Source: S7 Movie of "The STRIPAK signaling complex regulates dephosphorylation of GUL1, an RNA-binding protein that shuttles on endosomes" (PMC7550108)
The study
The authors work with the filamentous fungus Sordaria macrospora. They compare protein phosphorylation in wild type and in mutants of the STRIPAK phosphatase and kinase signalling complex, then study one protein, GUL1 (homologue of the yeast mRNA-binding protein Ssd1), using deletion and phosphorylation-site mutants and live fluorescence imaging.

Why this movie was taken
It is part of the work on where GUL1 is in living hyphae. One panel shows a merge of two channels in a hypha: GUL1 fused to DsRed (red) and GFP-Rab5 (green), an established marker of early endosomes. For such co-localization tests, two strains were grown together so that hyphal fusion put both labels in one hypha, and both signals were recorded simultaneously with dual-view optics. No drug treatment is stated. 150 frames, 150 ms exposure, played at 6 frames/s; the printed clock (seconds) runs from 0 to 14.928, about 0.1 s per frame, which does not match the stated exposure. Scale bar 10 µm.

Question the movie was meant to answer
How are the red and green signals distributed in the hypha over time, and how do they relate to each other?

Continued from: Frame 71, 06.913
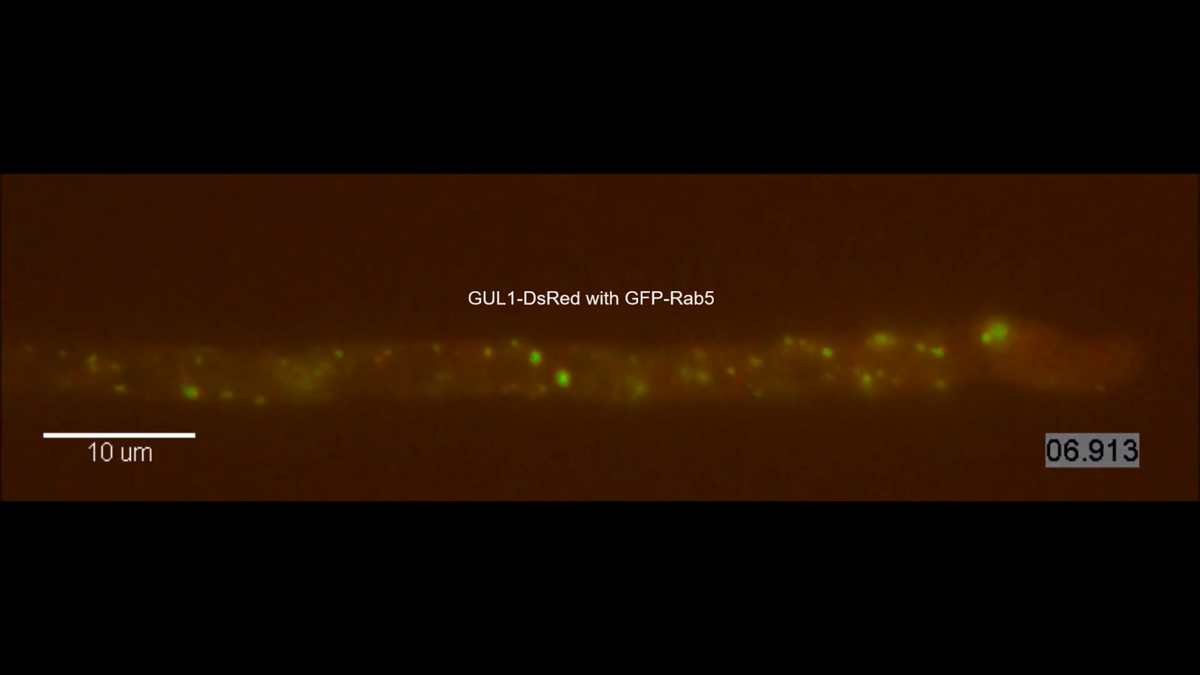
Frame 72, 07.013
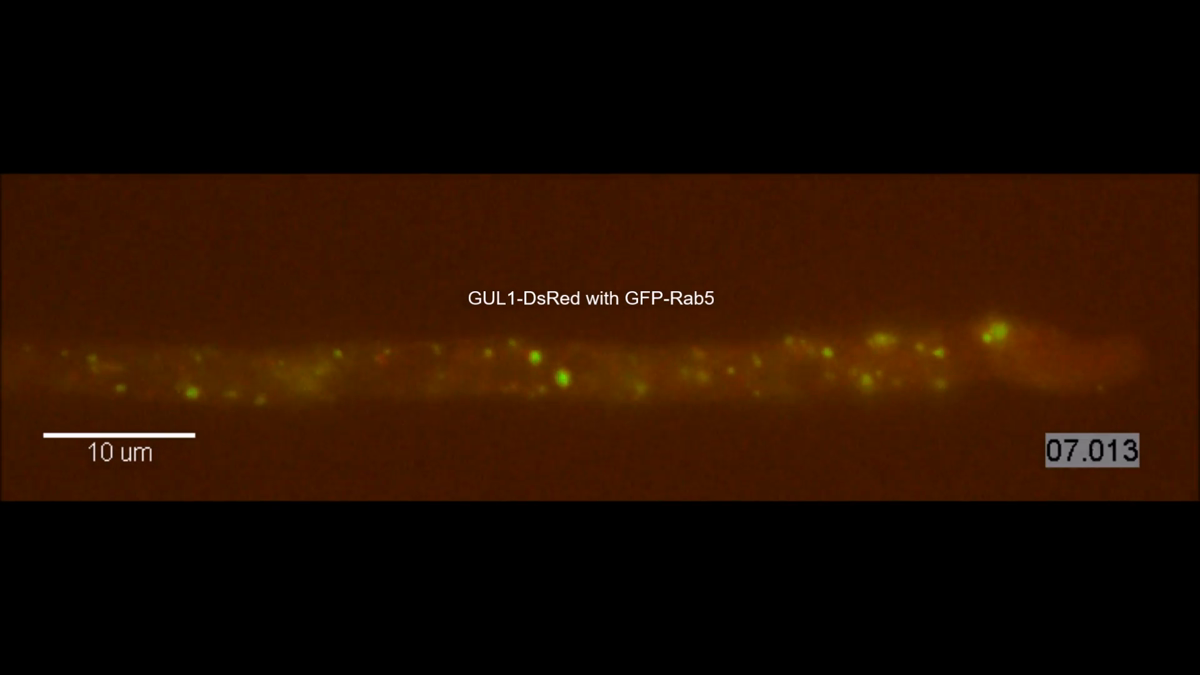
Early endosomes show no clear run over this 0.1 s step. The compact endosome and the larger Rab5 group at the bulge keep their spacing, and the pair just behind them and the two brightest mid-hypha endosomes stay within about 0.1 µm. This adds little to the several-second hold already seen, which still favours tethering or idle motors for this group. The spot that recently came into view between two edge endosomes toward the rear may have shifted about 0.3 µm tipward. A motor could do that, but one step this close to the detection limit does not establish a run.

GUL1 still forms a diffuse apical haze extending well beyond the bulge endosomes, so much of it there is not confined to bright Rab5 endosomes. The endosomes and cytoplasm look richer in GUL1, but the empty medium rises too, so this is not recruitment. A single step this short cannot show whether a GUL1 focus and an endosome are moving together.

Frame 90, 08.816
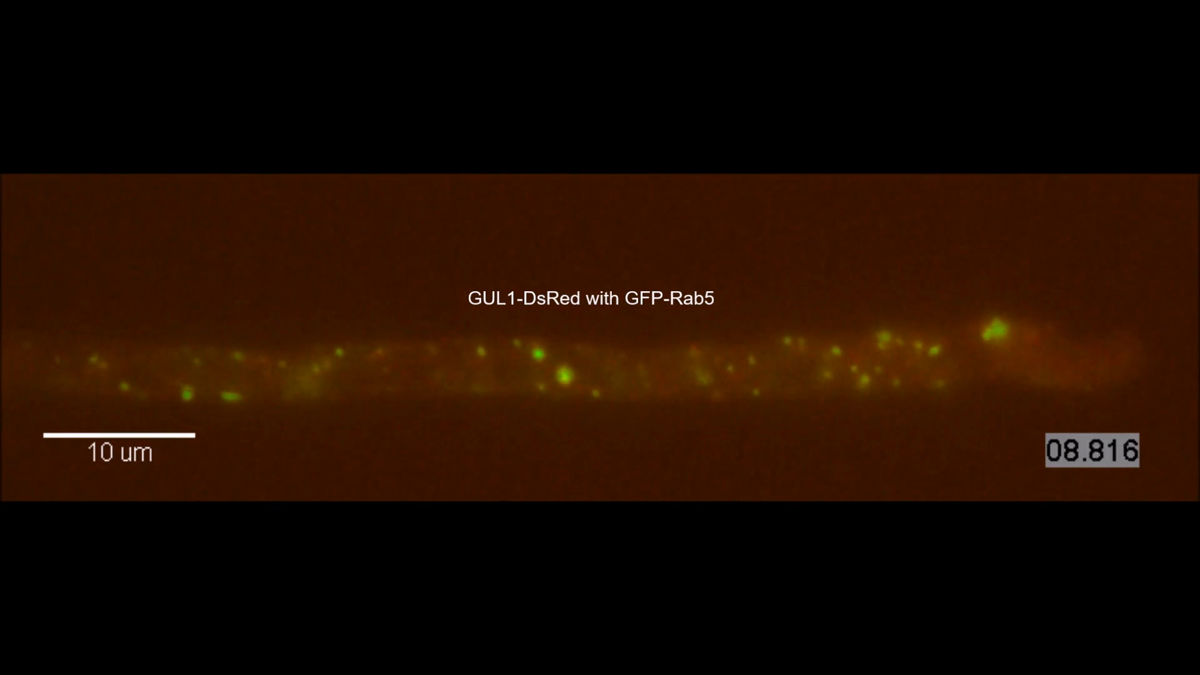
Turning points now appear in both populations, as expected when opposing motors take over from each other. Toward the rear, the GUL1 focus running away from the tip gains about 2 µm more, and at about 7.8 s a GUL1 focus leaves the same place toward the tip, covering about 2 µm by the end. A reversal is the simplest reading, though two particles crossing there would look alike. Ahead of the brightest endosome, the Rab5 endosome that had stopped after its tipward run starts back at about 7.7 s and covers some 3 µm away from the tip, near 2.7 µm/s, probably by dynein.

Another Rab5 endosome at the rear edge holds for about 0.6 s, then runs some 2 µm away from the tip, accelerating from below 1 to nearly 3 µm/s. Its neighbours shift only slightly, which argues against flow and shows that "parked" can be temporary. The small apical endosome creeps about 0.7 µm away from the tip, slow enough for diffusion or loose tethering. The compact endosome in the bulge cluster becomes harder to separate from the larger group, but contact and fusion cannot be distinguished.

The apical GUL1 haze persists, and no GUL1 focus visibly accompanies the accelerating rear endosome.

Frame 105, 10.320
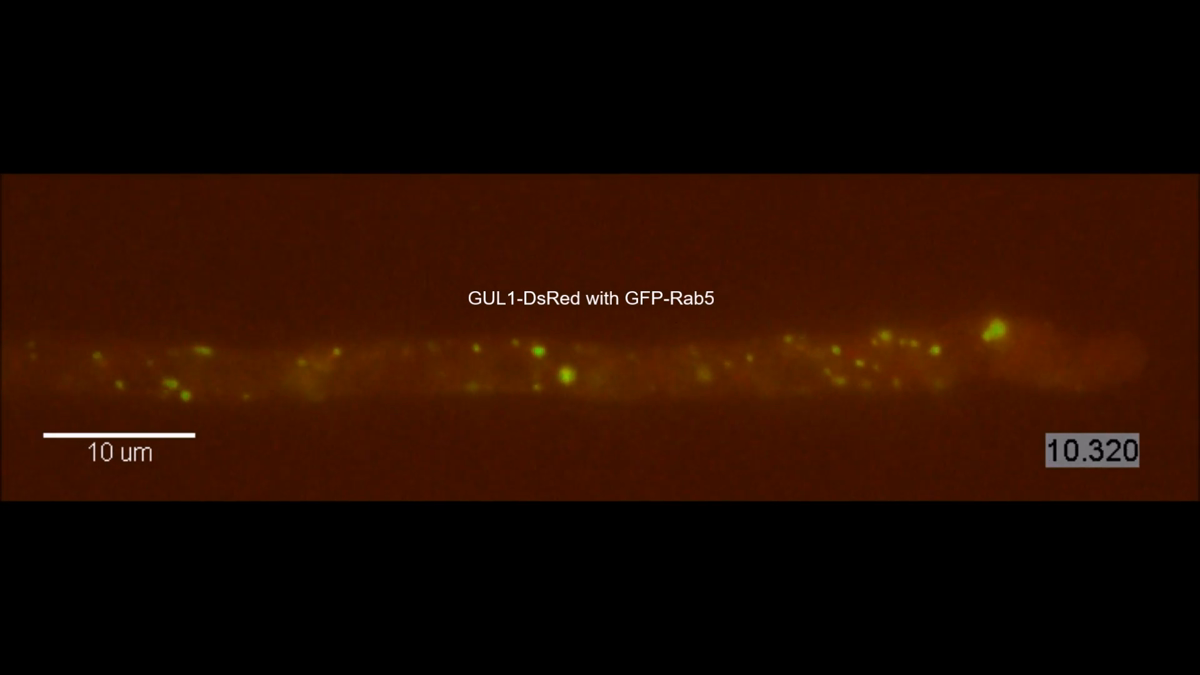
Early endosomes and GUL1 particles pass through crowded sites without being captured. The edge endosome that had just started toward the rear continues away from the tip, covers about 4 µm in 1.5 s (near 2.7 µm/s), merges optically with a stationary endosome, and ends beyond it while one remains behind. Passing is the simplest reading, though the two could have swapped roles. On the opposite edge, another endosome moves about 2.4 µm rearward, more slowly at about 1.6 µm/s. Meanwhile the tipward GUL1 focus in the rear part of the hypha covers about 3.4 µm at 2.2 µm/s, in the opposite direction to these endosomes. A dim Rab5 spot lies close behind it for part of the way, a possible but weak partner.

Near the end, a small Rab5 endosome emerges from beside the brightest one and runs about 1.6 µm away from the tip in 0.6 s. GUL1 signal lies just ahead of it, less than 1 µm away by the end, making this the next pair to follow.

The brightest mid-hypha endosomes and the bulge cluster stay parked. The cluster's compact endosome remains distinguishable from its larger neighbour, which weakens the earlier suggestion of fusion. The apical GUL1 haze persists; its late rise is shared by the medium.

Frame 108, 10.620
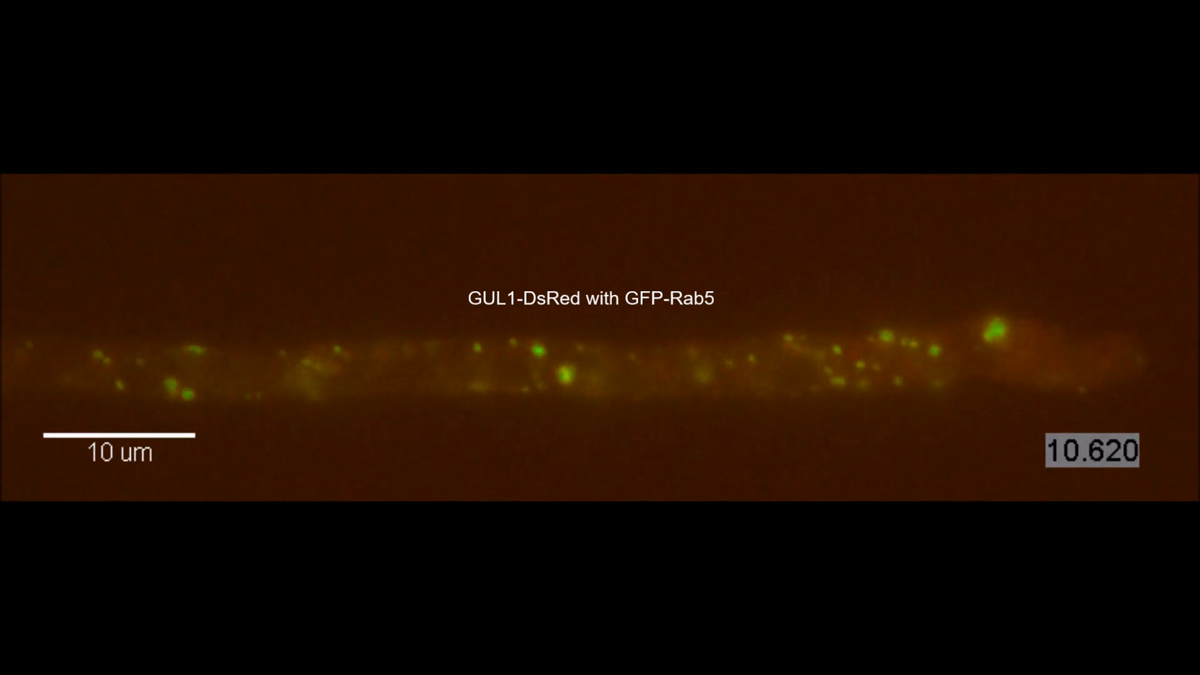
A GUL1 signal and a Rab5 endosome now travel the same way together. The small endosome that emerged beside the brightest one moves on about 0.8 µm away from the tip in 0.3 s, and a GUL1 focus keeps just ahead of it, about half a micrometre away, at the same pace. Matched direction and speed are stronger evidence of shared transport than overlap at rest, though the offset leaves open whether GUL1 sits on this endosome or on a neighbour pulled along the same microtubule. Dynein is the likely motor.

Most other endosomes stay parked, while a faint Rab5 endosome toward the rear shifts about 0.6 µm away from the tip, too dim for a firm track. Beside the rearmost bright endosomes, one Rab5 spot now reads as two; crowded endosomes drifting apart or a focus change explains this as well as fission. The bulge cluster still shows its compact endosome against the larger group.

In the apex, a small speck at the lower hyphal edge gradually becomes distinct without measurable displacement, so it probably came into focus. GUL1 there otherwise remains a haze; its lower level relative to Rab5 is matched in the medium, so it is not release.

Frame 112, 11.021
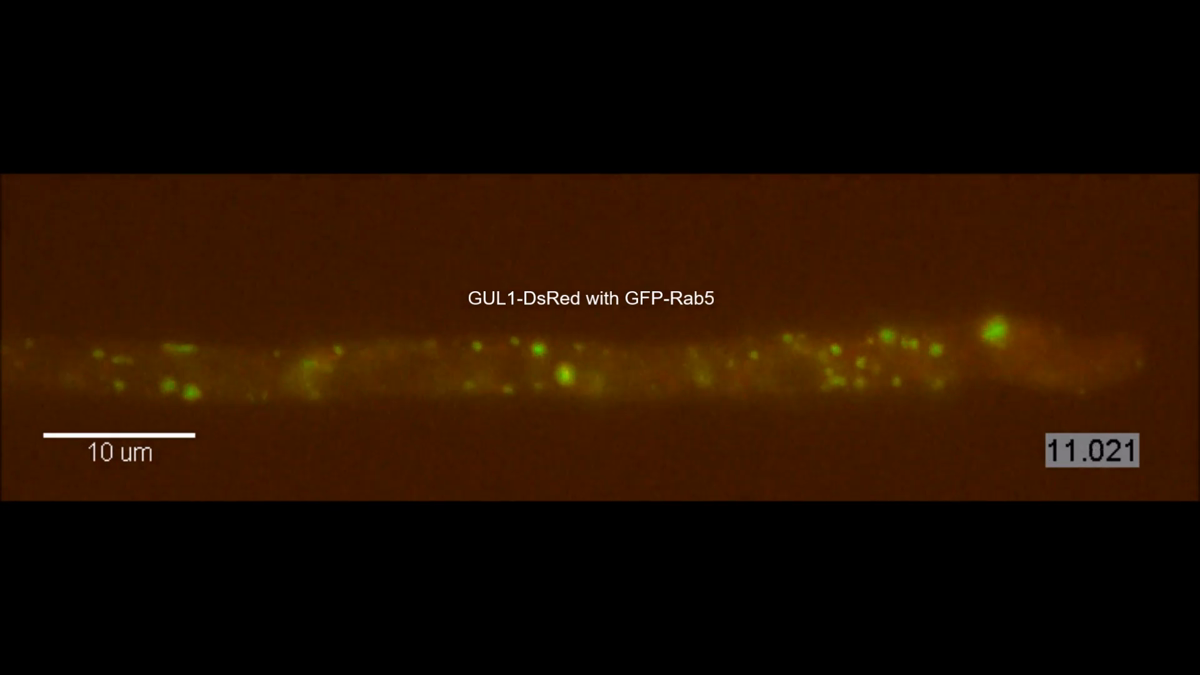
The joint rearward run continues, so GUL1 and Rab5 now keep company over more than 2 µm. Behind the two brightest endosomes, the small Rab5 endosome covers about another 1 µm in 0.4 s, near 2.6 µm/s, and the GUL1 focus stays at its leading side, roughly 0.3-0.7 µm ahead. In *Ustilago*, the RNA-binding protein Rrm4 hitchhikes on moving early endosomes [PMC4148197]; this pair is compatible with something similar for GUL1, but it does not show physical attachment.

Elsewhere the movements are short and individual. Toward the rear, one Rab5 endosome moves about 1 µm toward the tip, near 2.5 µm/s, while its immediate neighbour stays put; kinesin-3 is the likely driver, and no GUL1 focus visibly accompanies it. On the same edge, a longer streak of Rab5 signal extends rearward, through movement or an unresolved neighbour. Of the two spots that had just separated beside the rearmost bright endosomes, one rejoins its partner, favouring reversible crowding over fission. The compact endosome at the bulge is again harder to resolve from its larger neighbour, with no proof of fusion.

In the apex, a faint speck sharpens almost in place while the lower-edge speck dims in place, which fits focus changes better than transport.

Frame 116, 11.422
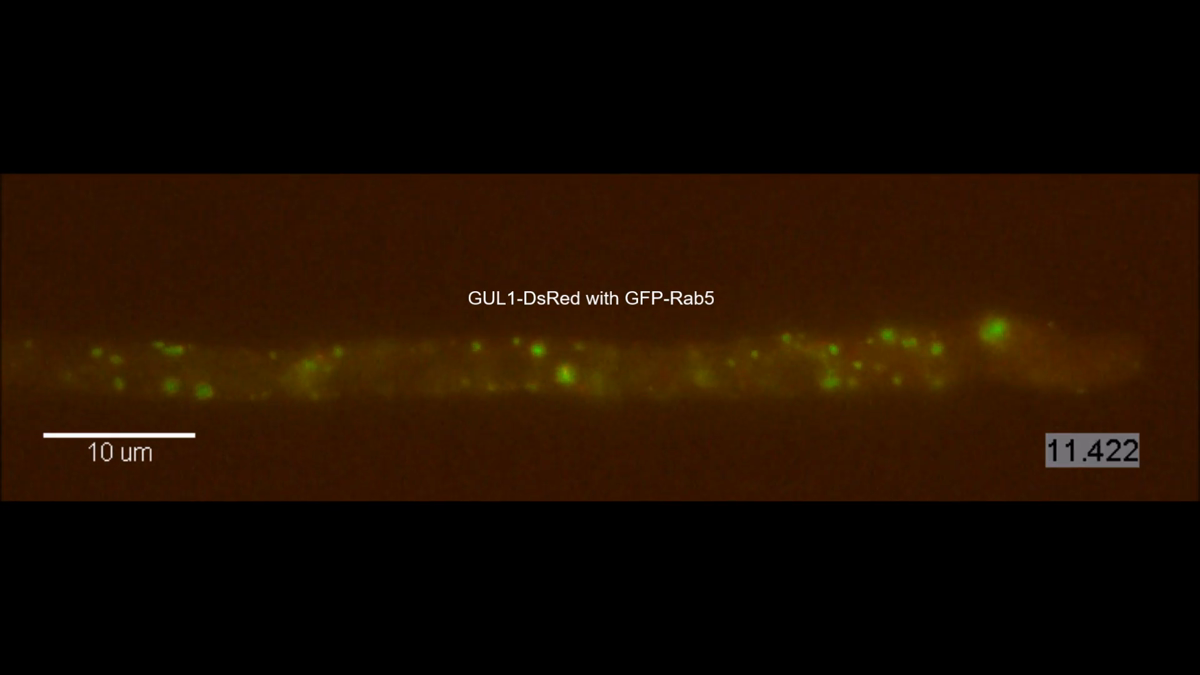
The joint run nears its end while a parked endosome starts moving elsewhere. Behind the two brightest endosomes, the small Rab5 endosome covers about another 1.1 µm away from the tip, and the GUL1 focus beside it closes its lead until the two can hardly be separated. Over the past 1.7 s they have shared direction and similar speed for about 4 µm, which independent diffusion would not produce.

Toward the rear, the rearmost bright Rab5 endosome, long at rest, advances about 0.8 µm toward the tip at a fairly steady 2 µm/s, while the partner beside it shifts only slightly. That fits kinesin-3 engaging a parked organelle, though so short a run remains provisional, and no clear GUL1 focus follows it. On the opposite edge, the drawn-out Rab5 signal resolves into a small spot and a larger one, supporting crowded endosomes rather than a single stretched organelle.

In the apex, a faint speck at the hyphal edge near the bulge becomes distinct and drifts about 0.4 µm away from the tip, too little to tell transport from diffusion. The lower-edge speck is still visible and almost still, so its earlier dimming was not loss. The bulge cluster stays parked, and the GUL1 haze persists; its late drop relative to Rab5 also occurs in the medium.

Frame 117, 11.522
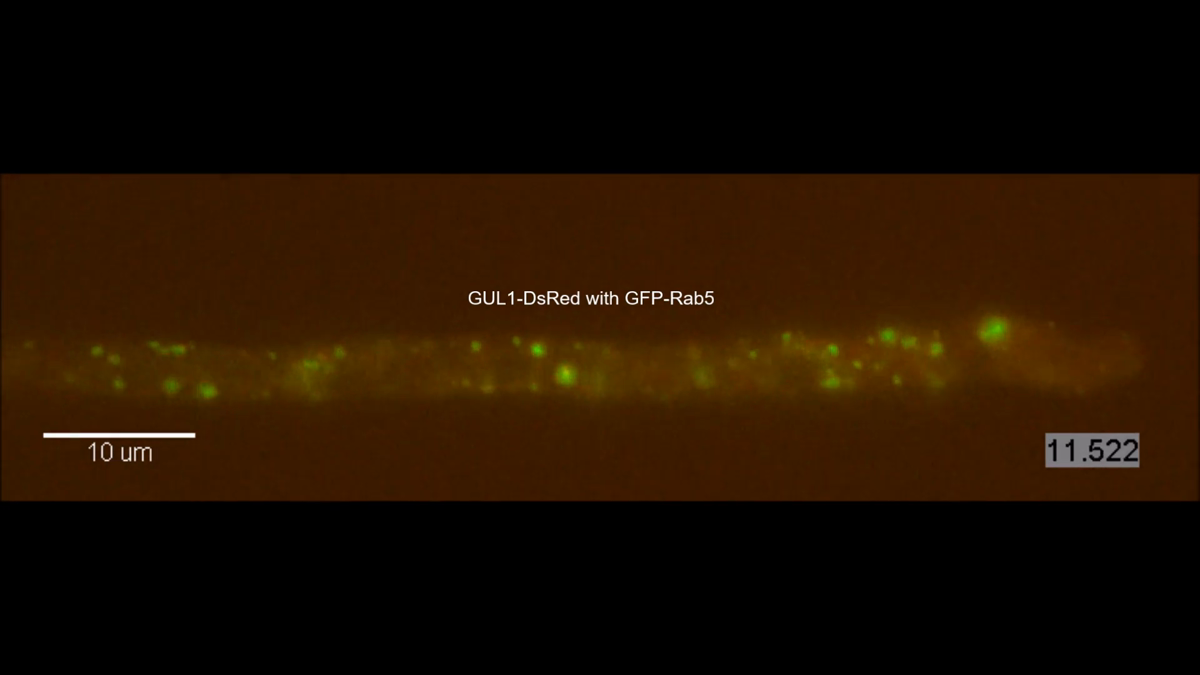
The rearmost bright early endosome continues the tipward run it had just begun. This Rab5 endosome gains roughly another 0.3 µm in 0.1 s, near 3 µm/s, while the partner beside it stays put. The step alone is close to the detection limit, but the unchanged direction and similar speed make diffusion less likely and strengthen the case for kinesin-3. On the opposite edge, the crowded Rab5 signal now reads as a short chain of small spots, again fitting several neighbouring endosomes rather than one stretched organelle.

Most others hold, including the bulge cluster and the brightest mid-hypha endosome. Ahead of mid-hypha, one small endosome loses much of its Rab5 signal in place while its neighbour remains distinct. It probably slipped out of focus; Rab5 release cannot be judged from one step, and the weaker Rab5 signal leaves the spot looking relatively richer in GUL1 without showing recruitment. GUL1 otherwise remains an apical haze, and no distinct focus accompanies the runner.

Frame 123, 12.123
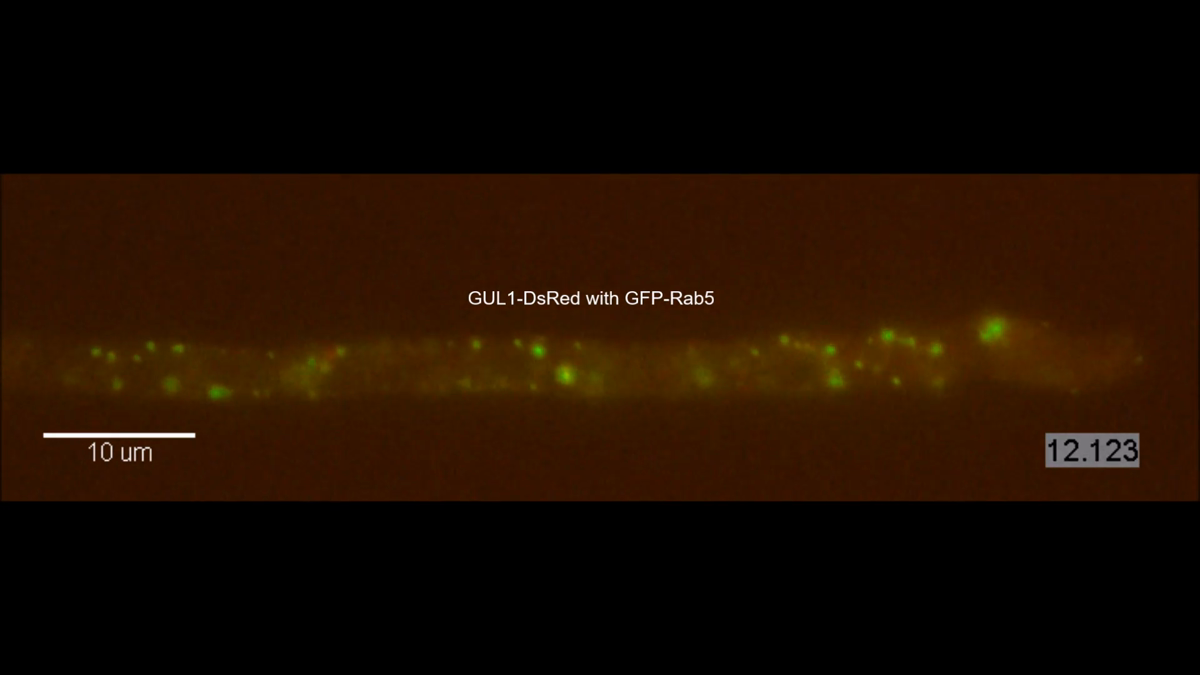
The tipward run of the rearmost bright early endosome slows but does not stop. This Rab5 endosome gains about 0.5 µm in 0.6 s, near 1 µm/s and well below the 2-3 µm/s of the preceding steps, while its former partner stays put. Kinesin-3 is still the likely driver, now perhaps working against drag, crowding or an opposing dynein. On the opposite edge, the short chain reduces to two separate small endosomes; the middle spot either joined a neighbour or left focus. Behind the two brightest endosomes, the small Rab5 endosome that had run with GUL1 reaches a dim, parked patch and blends into it, so the joint run ends or pauses there.

In the apex, the faint speck at the edge near the bulge drifts another 0.4 µm or so away from the tip, keeping its earlier direction. The lower-edge speck, nearly still before, shifts similarly by about 0.3 µm. A shared direction could reflect slow movement of the apical cytoplasm as much as motors. Both specks are too dim to show that GUL1 and Rab5 travel together. The bulge cluster, its compact endosome again distinguishable, stays parked, and the apical GUL1 haze persists.

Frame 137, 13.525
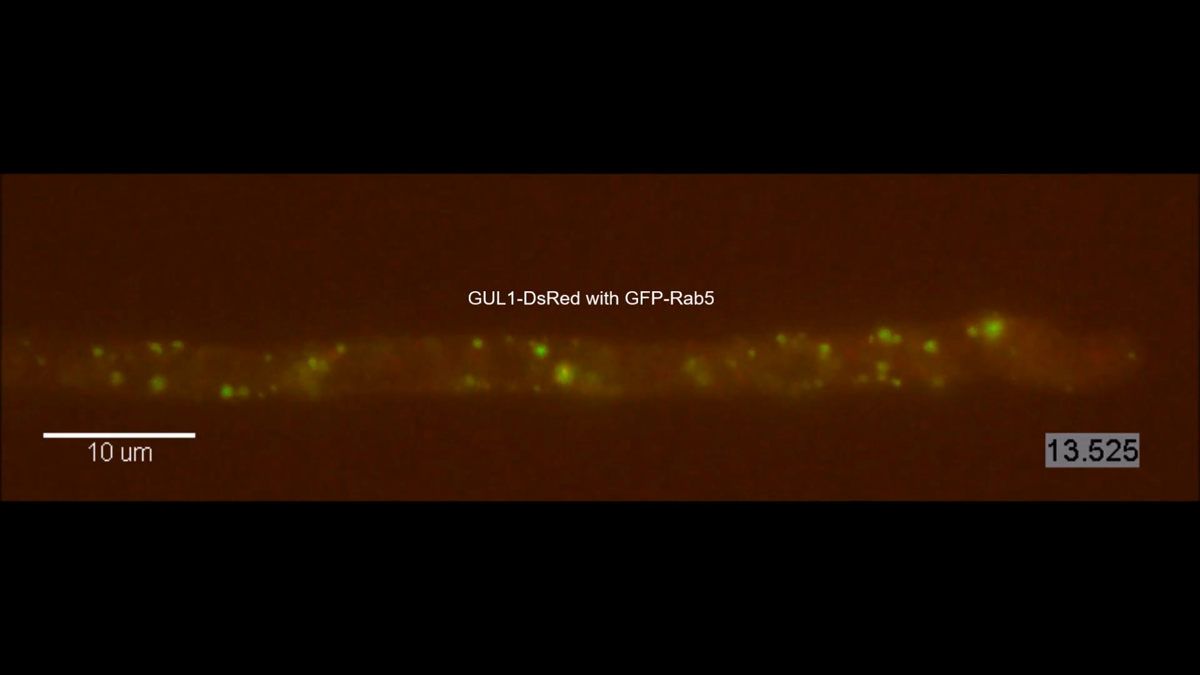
The parked bulge cluster now gives up one of its early endosomes. The compact Rab5 endosome barely shifts for about 0.9 s, then moves some 0.6 µm away from the tip in 0.5 s, near 1.3 µm/s, while the larger group stays put. A visible gap opens between them, so the two had not fused and the compact one's hold was temporary; dynein is the likely driver. A larger endosome near the rear's lower edge also starts late, moving about 0.8 µm rearward. Behind the bulge, an elongated Rab5 endosome pulls out of a crowded group and runs about 3 µm toward the tip at roughly 2 µm/s, ending among other endosomes. Kinesin-3 probably drives it.

In the apex, the endmost speck holds, then shifts about 0.4 µm rearward in the last 0.2 s, too short to establish a run. The departing compact endosome looks slightly richer in GUL1 than its former neighbour, but the medium's GUL1 level rises too and no distinct GUL1 focus moves with it. No focus clearly accompanies the tipward runner either. These departures therefore look like endosome traffic without much GUL1, unlike the earlier joint run. The apical haze persists.

